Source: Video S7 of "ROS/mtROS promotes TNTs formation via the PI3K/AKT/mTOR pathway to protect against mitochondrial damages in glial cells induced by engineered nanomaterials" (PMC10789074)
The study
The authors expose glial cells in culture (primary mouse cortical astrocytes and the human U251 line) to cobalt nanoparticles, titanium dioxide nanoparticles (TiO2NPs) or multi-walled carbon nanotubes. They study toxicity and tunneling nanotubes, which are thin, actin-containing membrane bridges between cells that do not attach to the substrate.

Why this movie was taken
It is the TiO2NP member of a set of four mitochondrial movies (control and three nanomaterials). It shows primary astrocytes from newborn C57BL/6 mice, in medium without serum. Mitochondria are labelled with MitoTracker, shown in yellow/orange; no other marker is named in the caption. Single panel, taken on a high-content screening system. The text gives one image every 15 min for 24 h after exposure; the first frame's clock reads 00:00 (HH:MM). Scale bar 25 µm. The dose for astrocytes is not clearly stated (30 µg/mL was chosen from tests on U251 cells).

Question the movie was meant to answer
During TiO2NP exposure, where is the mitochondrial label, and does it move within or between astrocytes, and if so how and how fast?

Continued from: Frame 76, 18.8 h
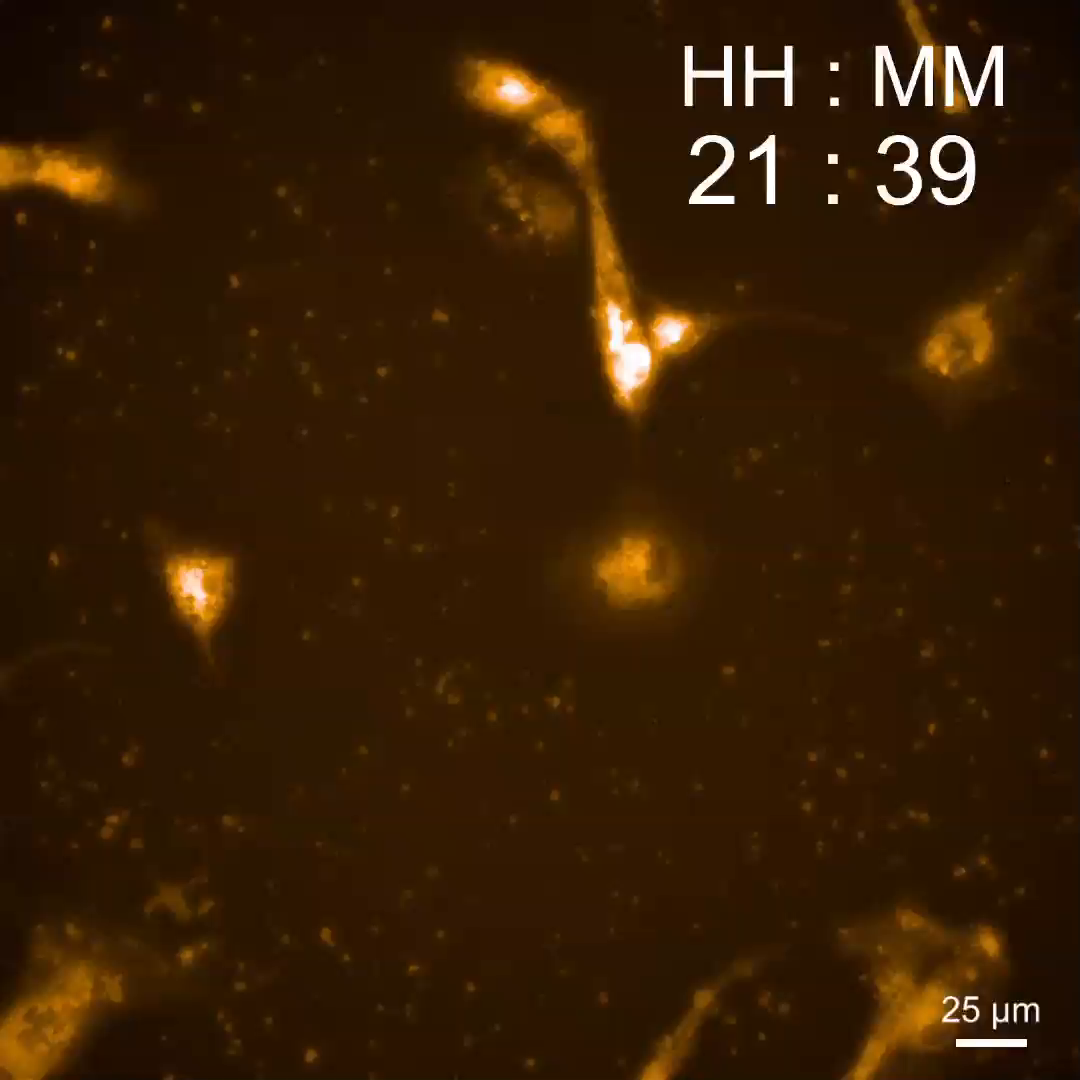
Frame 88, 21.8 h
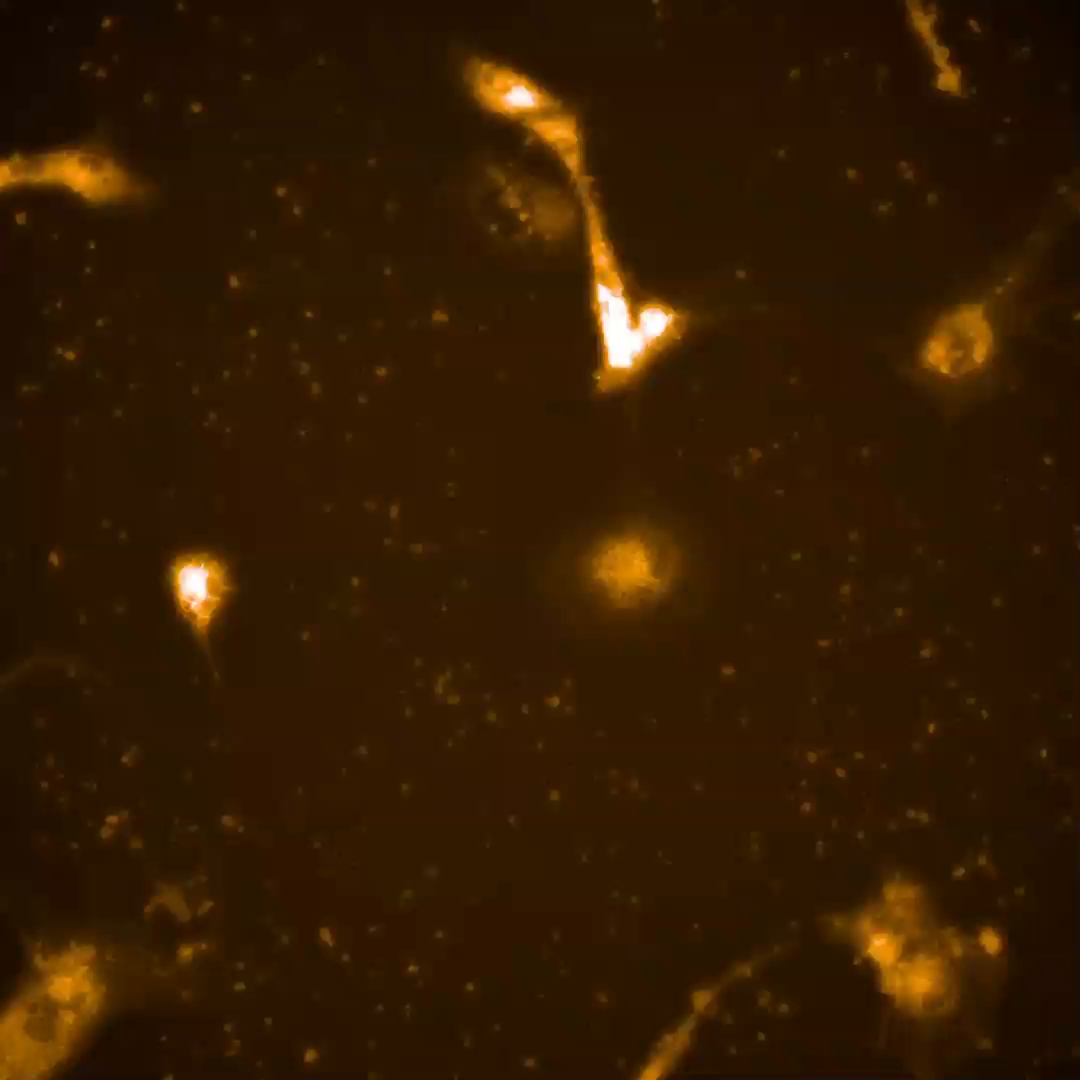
The small astrocyte completes its approach to the cord. Its bright mitochondrial mass moves another 6–7 µm, abuts the cord's between 22:48 and 23:23, and by 23:58 the two form a joined V. They probably press together, possibly through astrocyte junctions, but saturation hides any boundary. Whole cells brought this label together, so it is not evidence of mitochondrial transfer. The small cell's process fades until barely visible, while the nearby bead wanders by a few micrometres without following it, supporting an external origin.

The faint strand below the cord stays roughly in place as the tip shifts sideways. A substrate-bound retraction fibre now seems likelier than a suspended nanotube, and no label visibly travels along it.

Contraction spreads. The lower-right astrocyte withdraws its stout arm into a lobed mass, and the isolated left-hand astrocyte rounds up with brighter, packed label. The upper-left astrocyte instead advances its tip about 10 µm, so some motility survives. The large right-hand and rounded cells barely change.

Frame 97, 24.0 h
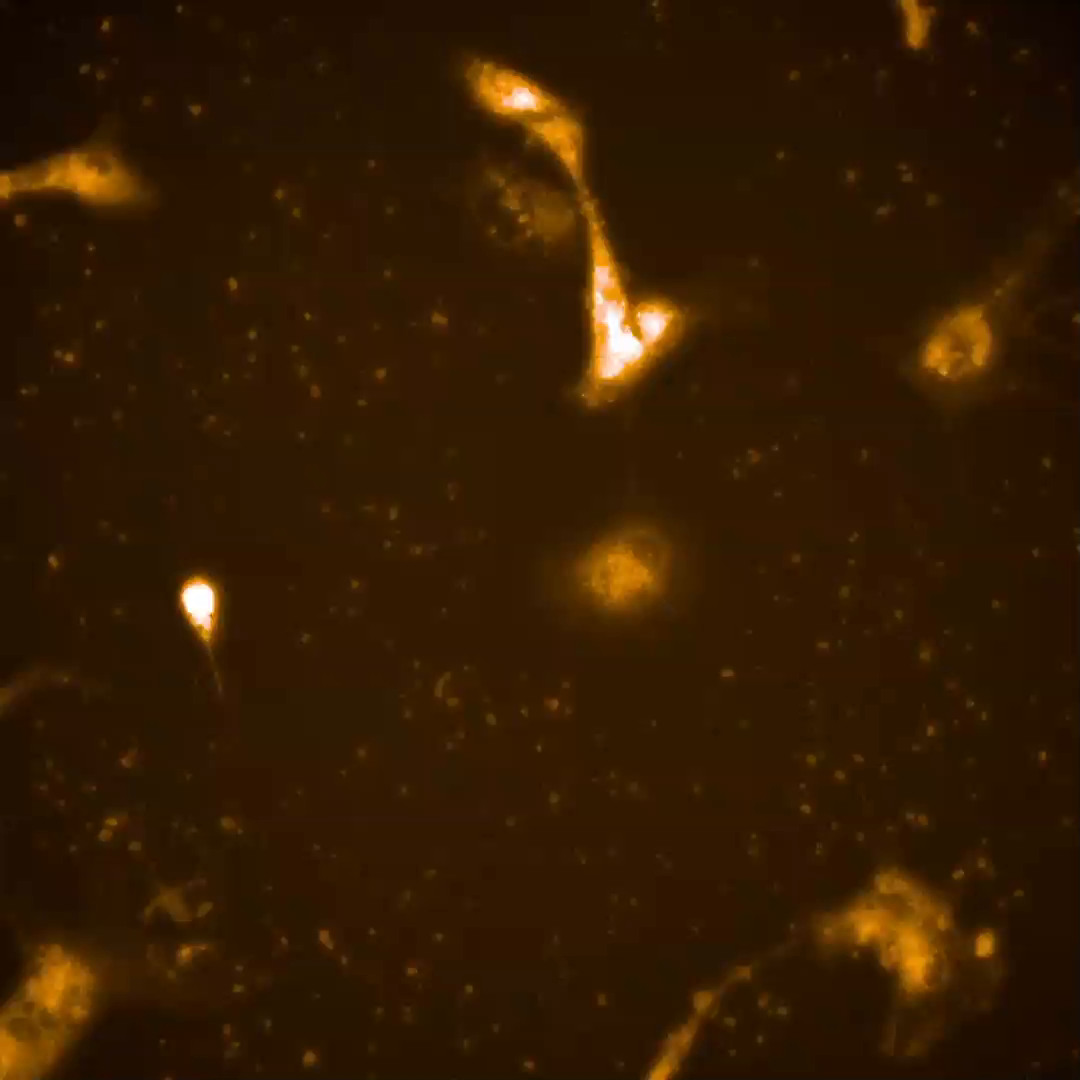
The isolated left-hand astrocyte carries contraction furthest, condensing from a rounded cell into a teardrop about a third narrower. Most of this comes in the second half of the interval, as the body shifts a few micrometres toward its tail, probably a retraction fibre. Its label saturates, consistent with crowding and thickness; apoptotic shrinkage is possible, but death is unproven.

The cord and small cell remain joined, but their label breaks into patches extending slightly up the cord while the tip advances about 5 µm. Slight thinning or mitochondrial dispersal could explain this, so compaction there is partly reversible. A hollow reopens in the rounded cell without spreading. The upper-edge process withdraws quickly, then stalls. The lower-left astrocyte still holds clear compartments, and the dim upper-left cell is still a fixed remnant with a labelled nucleus.

The lower-right astrocyte reshapes into a crescent whose arm nears a neighbour's beaded process. That process's main beads stay put, and contact is unproven. At this sampling, whole-cell contraction and process retraction dominate label movement; no mitochondrial transfer is visible. The study's untreated field also contracts, but its label never packs to saturation like this late in the movie. One field per condition cannot assign that difference to TiO2NPs.

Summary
Astrocyte shape, set by adhesion and actomyosin tension, determines how far mitochondria can spread, while motors normally distribute them along microtubules. At 00:00 the astrocytes were broad and flat, several with label concentrated beside the nucleus. By 01:27 this pool had faded unevenly, as it also does early in the study's untreated field. Clear compartments enlarged over the next two hours and had mostly gone from the central cells by 05:46, when the beaded process had broken down to a spot. At 06:04–06:21 the most vacuolated cell lost its cytoplasmic label, kept a labelled nucleus and stayed fixed, probably dead. From about 15:18 the lower-left astrocyte vacuolated too.

Contraction then dominated. The large right-hand cell drew in by 09:14 and condensed at 12:59–13:17, as an upper-edge process parted from it; the cell below the central group rounded up. By 18:11 the group was a narrow cord with intense clusters of label, and the small astrocyte joined it around 23:00. In the last frame, which shows no clock, the isolated left-hand astrocyte was a saturated teardrop.

Crowding and thickness probably explain much of the late brightening, so it cannot be read as higher membrane potential. The untreated field also contracts and thins, without late saturation. With one field per condition, early fading and contraction cannot be credited to TiO2NPs; the accumulating puncta and late saturation are better candidates.

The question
The movie answers this partly. Label lies mainly in cell bodies, often beside nuclei (00:00), with some in processes, and becomes compact as cells contract (05:46, 18:11, last frame). Within cells, the perinuclear pool rearranges over tens of minutes. An unidentified edge spot averaged about 0.2 µm/min inward, probably with the retracting margin; beads beside the large right-hand cell held still from 13:17 to the end. None of this measures motor transport: moving mitochondria in axons average 0.05–1 µm/s (PMC5084152), fast enough to be missed here. The clock steps 17 minutes per frame but the text says 15, so rates could be about 15% higher; some frames repeat the one before.

I saw no transfer between cells. The early process broke down without visible delivery, and the late joined label (last frame) came from whole cells meeting. Without an actin marker or resolved mitochondria, nanotube transfer is neither shown nor excluded. Even label crossing would not settle it, because MitoTracker passes from astrocytes to neurons without mitochondria (PMC13030966).

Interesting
1. Clear compartments enlarge and mostly leave the central cells by 05:46, but a second astrocyte vacuolates from about 15:18 and keeps its compartments. This could be endosome or macropinosome swelling after particle uptake, or serum-free stress; I saw nothing clearly comparable in the untreated field. I am fairly confident of the changes, not their cause. Image LAMP1, fluid-phase dextran and particle scatter, with serum-free controls and macropinocytosis or PIKfyve inhibitors.

2. The group's upper-left astrocyte, the most vacuolated, loses about three quarters of its cytoplasmic label, mostly in one frame step around 06:04–06:21, just after its vacuoles clear. Its nucleus turns from dark to brighter than the cytoplasm, and the remnant never moves again. Death with dye leaving the mitochondria is likely; the link to vacuoles or particles is a guess. Combine TMRM with a potential-independent mitochondrial protein tag, a viability dye and per-cell particle load.

3. Puncta outside cells increase two- to fivefold between 01:27 and 05:46, depending on the brightness cutoff, and keep rising to the end; the untreated, cobalt and nanotube fields show no lasting rise. Settling TiO2NP agglomerates that scatter light or bind dye are a good candidate, but some puncta are cell remnants, such as the cluster left where a branch withdrew by about 02:00. I am confident of the increase, though focus may exaggerate it, and unsure of identity. Compare particles plus dye without cells, unlabelled cells plus particles, and TOM20 or CD63 staining.

